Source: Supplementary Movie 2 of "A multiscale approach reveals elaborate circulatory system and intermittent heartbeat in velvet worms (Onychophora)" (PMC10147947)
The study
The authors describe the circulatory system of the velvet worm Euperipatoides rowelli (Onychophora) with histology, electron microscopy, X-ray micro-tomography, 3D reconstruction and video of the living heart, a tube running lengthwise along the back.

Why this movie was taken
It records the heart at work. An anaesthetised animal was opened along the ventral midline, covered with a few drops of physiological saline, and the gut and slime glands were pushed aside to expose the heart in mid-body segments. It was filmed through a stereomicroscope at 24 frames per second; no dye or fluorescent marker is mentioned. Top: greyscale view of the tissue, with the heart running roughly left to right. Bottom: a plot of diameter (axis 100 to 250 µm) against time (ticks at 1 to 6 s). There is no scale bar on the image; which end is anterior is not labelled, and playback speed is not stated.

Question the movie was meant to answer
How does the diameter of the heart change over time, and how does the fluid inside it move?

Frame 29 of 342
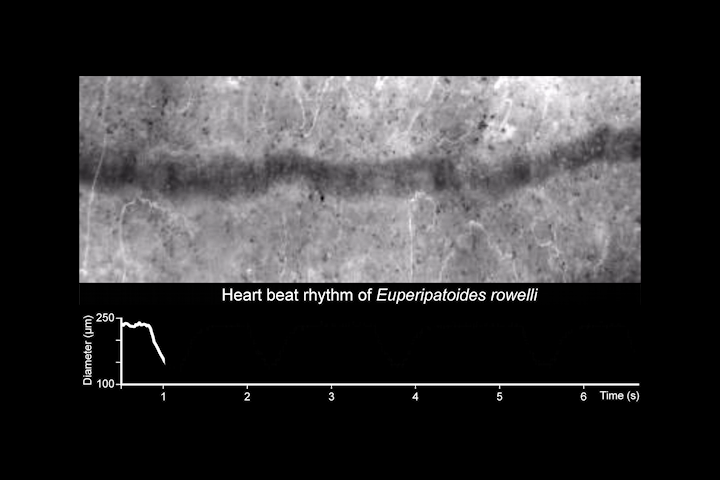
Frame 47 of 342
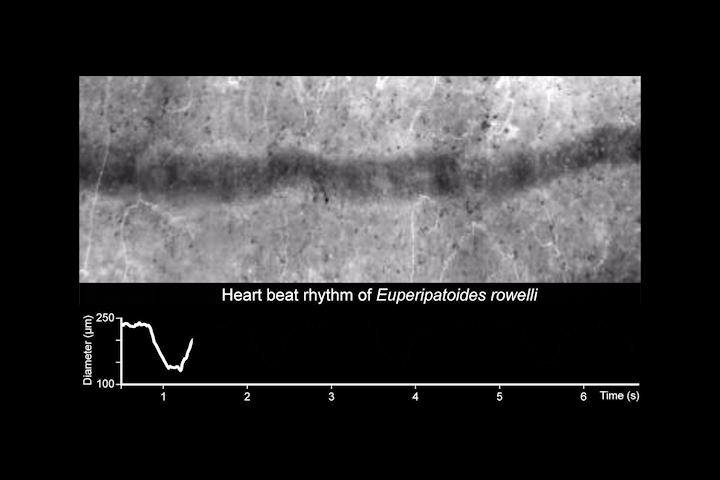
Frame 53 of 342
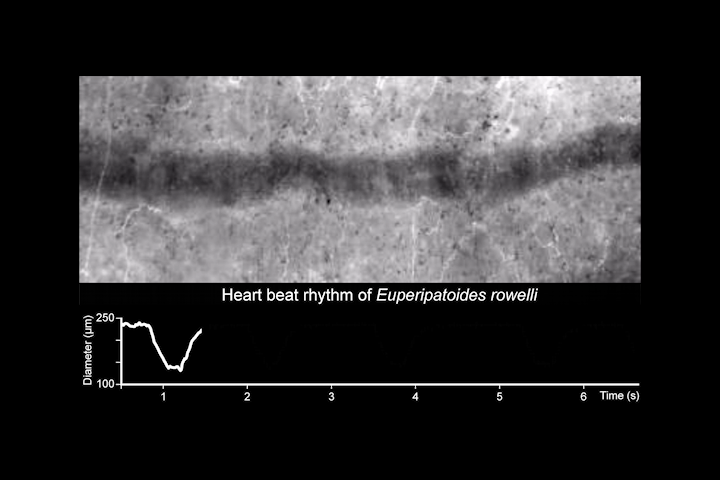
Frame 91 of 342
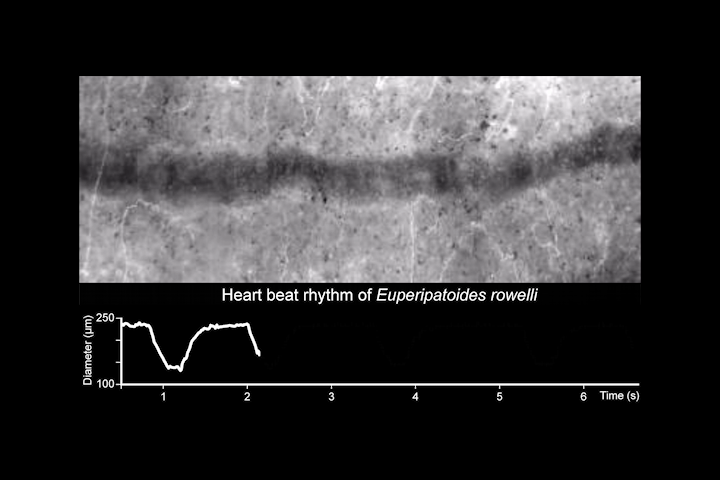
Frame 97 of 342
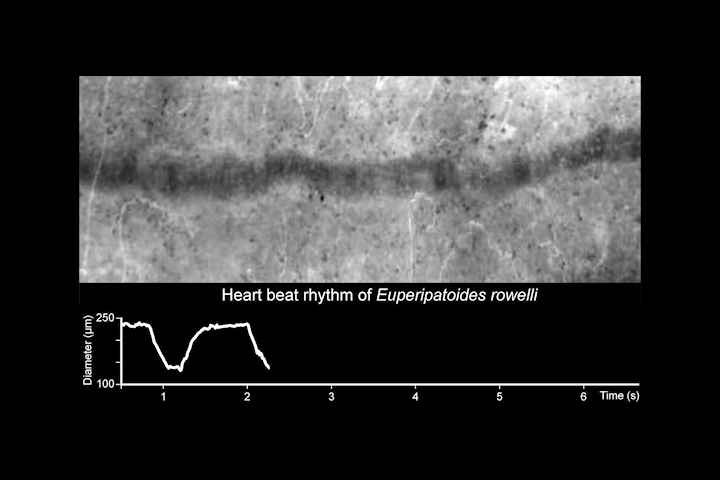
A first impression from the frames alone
Haemolymph runs toward the same end while the tube empties and while it refills. Seen (as tracked in the notes): a pale cell is swept toward the straight end in the first systole, and cells run the same way after all four refills, at separate places in the lumen. Seen: the exposed segments narrow and widen nearly together, with no resolved wave or valve. A uniformly pulsing tube should push fluid both ways and draw it in from both sides. Inference: ostia beyond view feed the oblique end, segments toward the straight end fill from behind, a fast wave is hidden, or the tube works by impedance (valveless) pumping. Flow through the whole cycle would make output less pulsatile than the diameter suggests. The systolic part rests on one cell.

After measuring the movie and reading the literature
Velvet worm blood coasts forward, then drifts back
In one opened velvet worm heart, blood cells kept coasting toward the same end as the tube finished refilling after each of four beats, but in the one long pause seen whole they turned and drifted back, so flow was not one-way through the whole cycle.

First, what is missing. The systolic direction rests on one cell in one of five contractions, and no direction could be resolved in the first three quarters of refilling. Movie 3, with ostia and hemocytes, was not available, so nothing was repeated in a second recording.

The first reader saw pale cells run toward the straight end while the heart empties and after it refills, and proposed one-way flow through the whole cycle. The directions are right. The whole-cycle claim is not.

I straightened the heart, removed the repeating wall pattern and made space-time plots. After 4 of 4 refills, bright cells run left and slow smoothly. A filter with duplicate hits merged gives 30 left and 0 right in the four post-refill windows, none beside the heart and one in a shuffled control. The wall slides right meanwhile, so it is not carrying them. In three of four beats the first tracked points come when the tube has regained 75-85% of its width, so forward flow at the end of refilling is shown there; in beat 1 the track starts at full width. The one systolic cell reached about 20 px/frame leftward.

Late in the long pause after beat 3 the cells go the other way, 5 right and 0 left, at well-separated places; the recording also opens on rightward drift, 2 strong right and 1 weak left. It is not a general rule yet: the pause after beat 2 shows no moving streaks late on, and after beats 1 and 4 cells were still going left when last seen. As contraction begins, three cells in two contractions jump backward, the clearest by 14 px before shooting forward.

The walls narrow almost together in this clip: no lag above about half a frame per 100 px, where the paper's speed implies about three on an inferred scale.

The paper already describes fast systolic flow, slowing and a short diastolic backflow for this movie, and explains the backflow as turbulence from ostial influx. Its figures plot area and draw pathways, not cell speeds. In beat 3 the backward drift comes after filling is complete, which fits that explanation poorly, but one pause and unseen ostia cannot decide it.

Backflow within pulsatile flow is known in a grasshopper heart, and forward flow in both relaxation and contraction in a mouse embryonic heart. This is a measured new case of a known kind. Filling from behind, ostial leak and impedance pumping are all untested; tracking beads with ostial state across short and long pauses would separate them.

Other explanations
(a) Wall sliding drags the spots. Against: the wall moves right while cells move left after refill, and late drift occurs with the diameter steady. 0.03.
(b) Particles outside the lumen. Tracks lie near the heart axis and strips beside the heart give 0/0; a layer above or below in projection cannot be excluded. 0.07.
(c) Hidden peristaltic wave. The paper's 8.9 mm/s implies about 3 frames/100 px on the inferred scale; measured 0.2 or less, with opposite signs in the two phases. A much faster wave is not excluded. 0.15.
(d) Valveless impedance pumping. Compatible, untested; the paper describes ostial and cardiac valves. 0.1.
(e) For the reversal: the paper's turbulence from influx through anterior ostia in diastole. Against: in beat 3 the drift comes after filling is complete, with similar speed at x about 94 and about 275-300. For: ostia are unseen, and the beat-2 pause shows no drift. 0.3.
(f) For the kick: contraction starting slightly earlier toward the straight end, or squeeze before ostia shut. Slope +0.22 frame/100 px includes 0. Undecided.

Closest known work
Nearest: PMC10147947 (source, opened), same movie: fast systolic flow, slowing, short diastolic backflow. Left as new: measured speeds, the coast at the end of refill (3 of 4 beats), reversal after the wall is steady (1 pause whole, 1 in part), a backward kick at onset (3 cells).
PMC2672055 (grasshopper heart, microbubbles; opened): pulsatile net-forward flow, intermittent backflow, oscillation, not bolus-like. Different animal; timing differs.
PMC7403774 (mouse embryonic heart tube; opened): forward flow in relaxation and contraction with brief retrograde flow. Same pattern of forward flow in both phases; no ostia.
PMC2944847, PMC6121077 (mosquito; abstracts only): alternating heartbeat direction, a different process.

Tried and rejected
Checks used a strip centred about 40 px too high and are void; a check showed the tracks lay in the real lumen and a check fixed the centre. A running-median background left wall motion dominant. The fast-motion filter found no excess in systole, main refill or late plateau, while it found the post-refill streaks strongly; a slow-motion filter was then run and found late rightward drift in beat 3 and at the start, none in beat 2. Two auto-linked fast tracks with z below 3 (f21-28, f243-253) were ignored. Movie 7 gave no flow. My first draft said cells reverse in long pauses generally, after about 50 frames; the beat-2 result does not allow that and it is withdrawn. Searches on other arthropod and fly hearts returned nothing closer by title or abstract.

